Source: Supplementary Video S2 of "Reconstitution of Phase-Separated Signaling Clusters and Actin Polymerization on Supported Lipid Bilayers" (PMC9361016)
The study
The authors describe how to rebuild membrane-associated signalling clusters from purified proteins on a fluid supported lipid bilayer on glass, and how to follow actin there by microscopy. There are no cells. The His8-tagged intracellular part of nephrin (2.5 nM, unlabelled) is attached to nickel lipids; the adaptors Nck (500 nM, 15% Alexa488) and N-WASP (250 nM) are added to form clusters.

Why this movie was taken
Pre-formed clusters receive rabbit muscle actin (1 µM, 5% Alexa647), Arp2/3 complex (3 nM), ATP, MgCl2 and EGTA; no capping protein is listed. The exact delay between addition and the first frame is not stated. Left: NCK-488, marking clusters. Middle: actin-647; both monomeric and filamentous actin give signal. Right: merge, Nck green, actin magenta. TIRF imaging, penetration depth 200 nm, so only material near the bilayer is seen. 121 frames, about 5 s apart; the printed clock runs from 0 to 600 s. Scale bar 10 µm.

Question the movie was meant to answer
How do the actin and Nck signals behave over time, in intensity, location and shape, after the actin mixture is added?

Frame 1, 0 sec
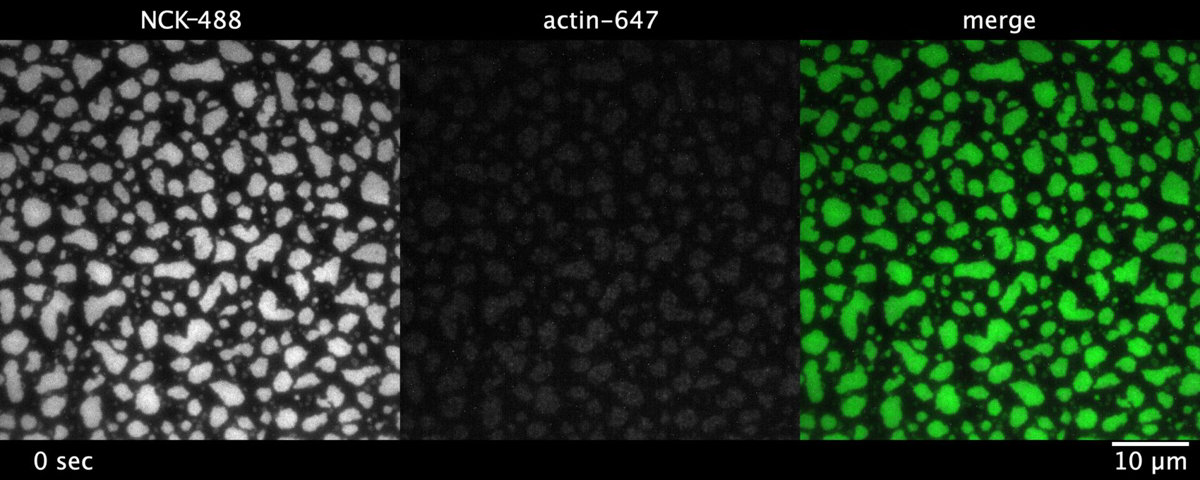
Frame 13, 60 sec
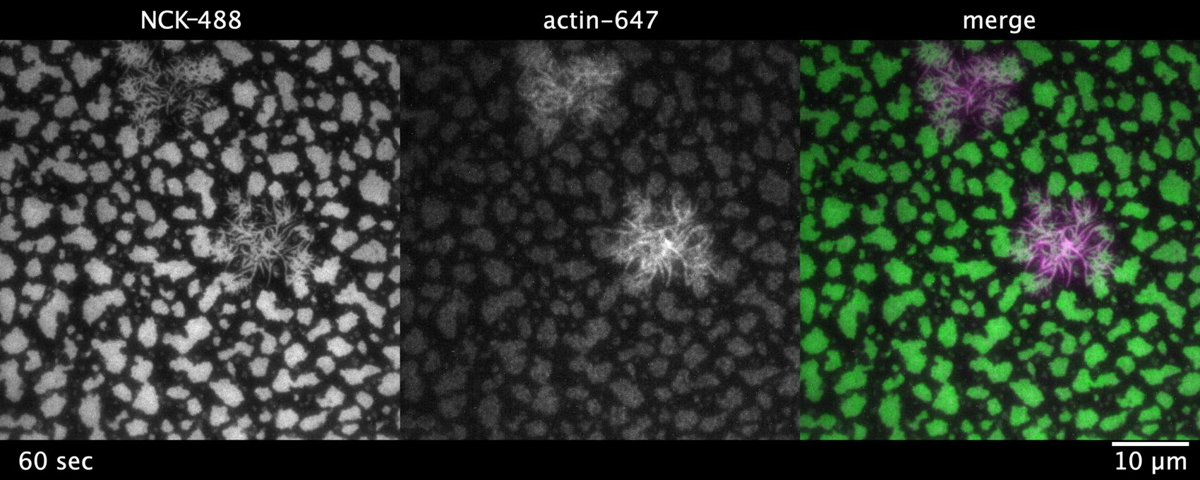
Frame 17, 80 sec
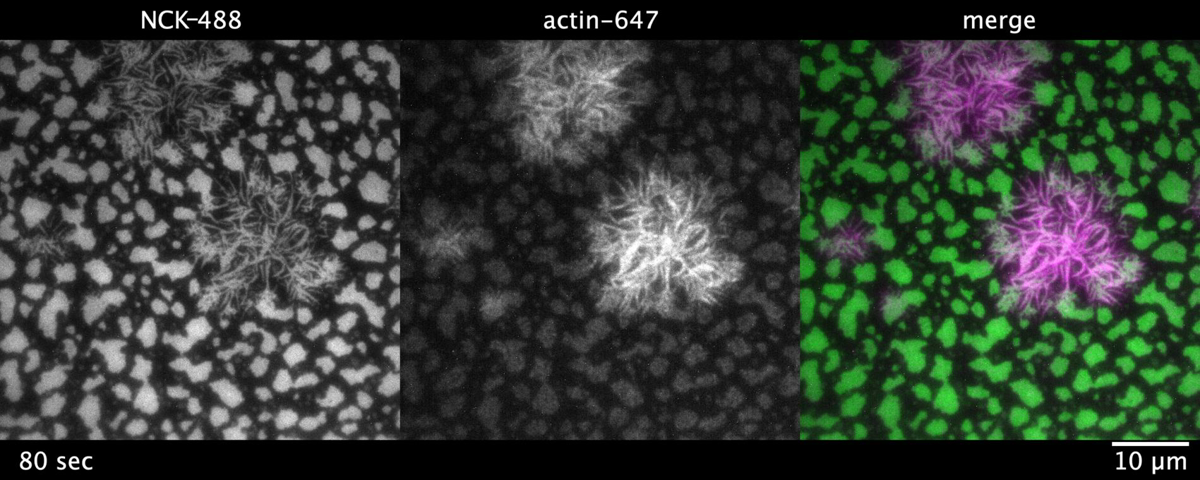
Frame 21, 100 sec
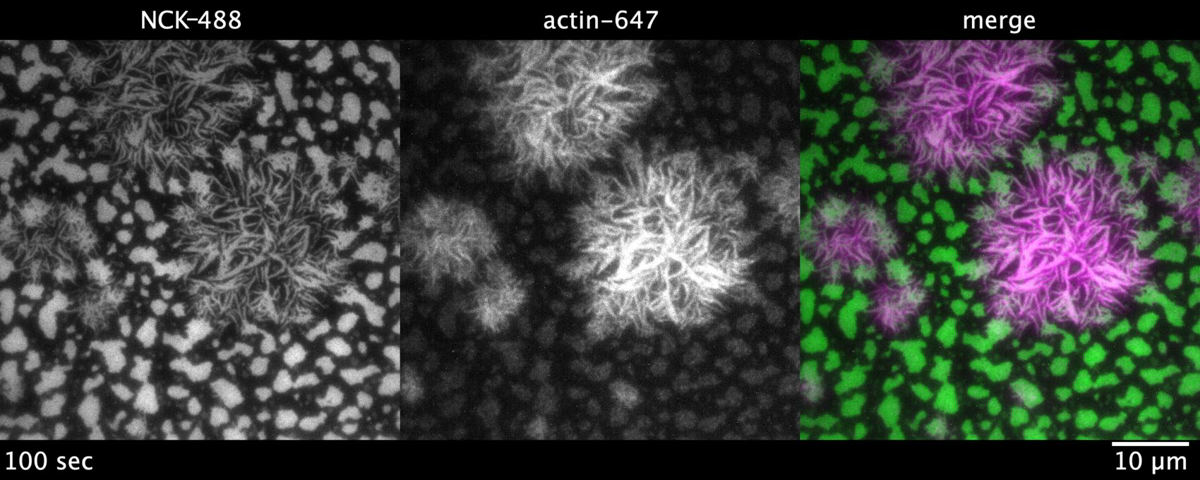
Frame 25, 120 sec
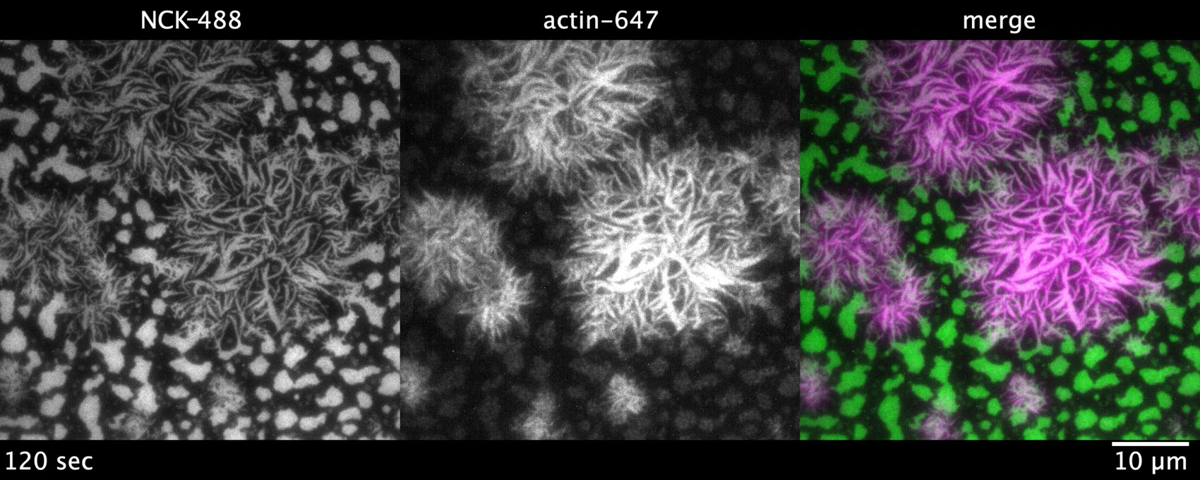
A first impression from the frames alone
Actin fronts advance several times faster than single barbed ends should grow. Seen: edges move at about 0.15-0.2 µm/s around 60-80 s while the core stays in place, which argues against the whole network sliding outward. Established: at 1 µM actin, barbed ends add roughly 10 subunits/s, or about 0.03 µm/s. Inference: the front may leap between clusters by seeding (loose fragments, or filaments arriving from above the TIRF layer), or N-WASP-bound actin stored in each cluster may feed ends at a locally raised concentration. Clustered WH2 domains can speed elongation in other systems. Pushing near the rim is also possible. Each route would make the condensate more than a passive nucleation site.

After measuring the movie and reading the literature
Actin outruns its expected speed across membrane condensates
In one movie of protein droplets on an artificial membrane, all six actin patches that were measured spread at least three times faster than textbook growth of one filament at that actin concentration, and two traced filament tips or thin bundles did too; why they are fast was not tested.

What cannot be settled comes first. This is one experiment and one field; N-WASP was unlabelled, no mutant or z-stack exists, and the clock was not checked independently. The cause of the speed is therefore untested.

The speed itself is there. After actin, Arp2/3 and ATP are added, a few droplets ignite and actin spreads from them. All six measured asters spread faster than the 0.03 µm/s expected at 1 µM actin. Four began at about 0.17-0.25 µm/s; two late ones began near 0.1. The central front slowed from 0.20 to 0.12 µm/s by 80-100 s. A stricter local-gradient measure gives 0.12-0.15 early on. The network behind the front slides at most 0.015 µm/s.

Two of two traced tips crossing droplet-free gaps moved at 0.13-0.15 µm/s in actin, about 0.1 by their Nck edges. They may be thin bundles. So visible ends are fast, and leaping is not needed to explain the front. Figure 4's bars disagree with the movie and with each other; diffraction leaves tips at or above about 0.07 µm/s, which is still about twofold fast.

In one contact followed closely, a tip touched a droplet, which then broke into filaments from that side over about 20 s. Since branching needs a mother filament, relay by contact is the natural inference. But 7 of 15 detached ignitions lay within 2.5 µm of existing actin, so some leaping remains possible.

For the extra speed I favour feeding by crowded N-WASP, at about 0.45. Droplets hold actin beforehand, and surface N-WASP is known to accelerate ends. The test available here is weak: cluster interiors look faster on average, but that measure is biased by density, and the single traced cluster overlapped the gap tips. Nck trails actin by 15-20 s in gaps, so a coat at the growing end is not shown. Actin loss from unreached droplets was field-wide, not local.

The main rival is filaments grown higher up landing on the sticky membrane. The Nck lag, and haze of up to 6 grey levels ahead of the front, favour it; continuous tip extension does not. I give it 0.25. Moderate errors in scale, clock or actin concentration together keep 0.15.

The source shows this aster expanding in Figure 4 but, in the passages read, measures no front speed. Against PMC5753033, what is new is only the setting, fluid condensates with a contact relay; the mechanism is unproven.

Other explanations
(1) Filaments grown above the evanescent field zip or settle onto the sticky membrane, so tip speed is landing speed. For: haze inside asters; actin precedes Nck in gaps by a median 15-20 s; gap actin 1-2 µm ahead of the front exceeds farther gaps by about 0-6 grey levels, most at frame 24. Against: the haze is faint early, when the front is fastest, and the two traced tips extend continuously from their roots. Untested without z-stacks. About 0.25. 
(2) Leaping by loose fragments. For: 7 of 15 detached ignitions lie within 2.5 µm of existing actin, 6 of those 7 mostly on clusters; the other 8 are more than 5 µm away and are independent starts. Against: faint linking filaments may lie below threshold, and gap tips are already fast. About 0.07 as main cause. 
(3) Ordinary elongation with wrong scale, clock or actin concentration. A fivefold scale error is excluded by diffraction, a twofold one is not; Figure 4 repeats the clock but from the same source; the corrigendum changes only ATP. A combination of moderate errors could remove the excess. About 0.15. 
(4) Network sliding: at most 0.015 µm/s in bulk; sliding of single rim filaments is not excluded. About 0.05. 
(5) Branching alone: by geometry it cannot carry a contiguous front faster than its fastest ends. About 0.03.

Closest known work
NEAREST: PMC5753033 (opened, passages). WASP-family proteins clustered on glass, including N-WASP, accelerate barbed ends, up to sixfold for WAVE1 in 1 µM profilin-actin; a WH2 domain alone suffices without profilin; speed switches at patch borders. Same: a similar fold-excess near surface N-WASP. Differs: fixed fragments on patterned glass and Acanthamoeba actin, with single ends tracked. LEFT AS NEW: a fast front and fast gap tips across fluid nephrin/Nck/N-WASP condensates, and one followed contact that set off a cluster; the border speed switch was not reproduced here. 
PMC5608943 (opened, passages): free elongation 0.03 µm/s per µM, matched by unrestricted networks from NPF patches; monomer depletion slows growth. It is the benchmark, and by showing no excess it also shows that NPF patches do not always speed growth. 
PMC11648614 (opened, passages): N-WASP condensates on bilayers concentrate and nucleate actin; no front speed in the passages read. 
PMC6624021 (opened, passages): Nck and N-WASP basic regions bind condensates to actin; no growth speed in the passages read. 
PMC4238058 (abstract only): nephrin/Nck/N-WASP phase separation.

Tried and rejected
Bulk sliding, saturation or splices and a fivefold scale error as causes. 
Local draining of stored actin: in unreached clusters actin first rises about 15%, then falls to 0.82-0.93 of its 20-25 s level by 115 s, with little dependence on distance; one far bin rose to 1.12 at frame 22. This fits field-wide depletion or bleaching and does not show local feeding. 
A Nck-based arrival map was not used for speeds because 27-36% of never-reached pixels also crossed threshold; its lag is reported as a weak point against my reading. 
Correction to my first draft: the haze ahead of the front reaches about 6 grey levels, not 4, and the Nck lag and the right-hand aster had been left out. 
Searches did not return the 2019 paper on nephrin cluster stoichiometry. All 40 calls are used, so no further test could be run.

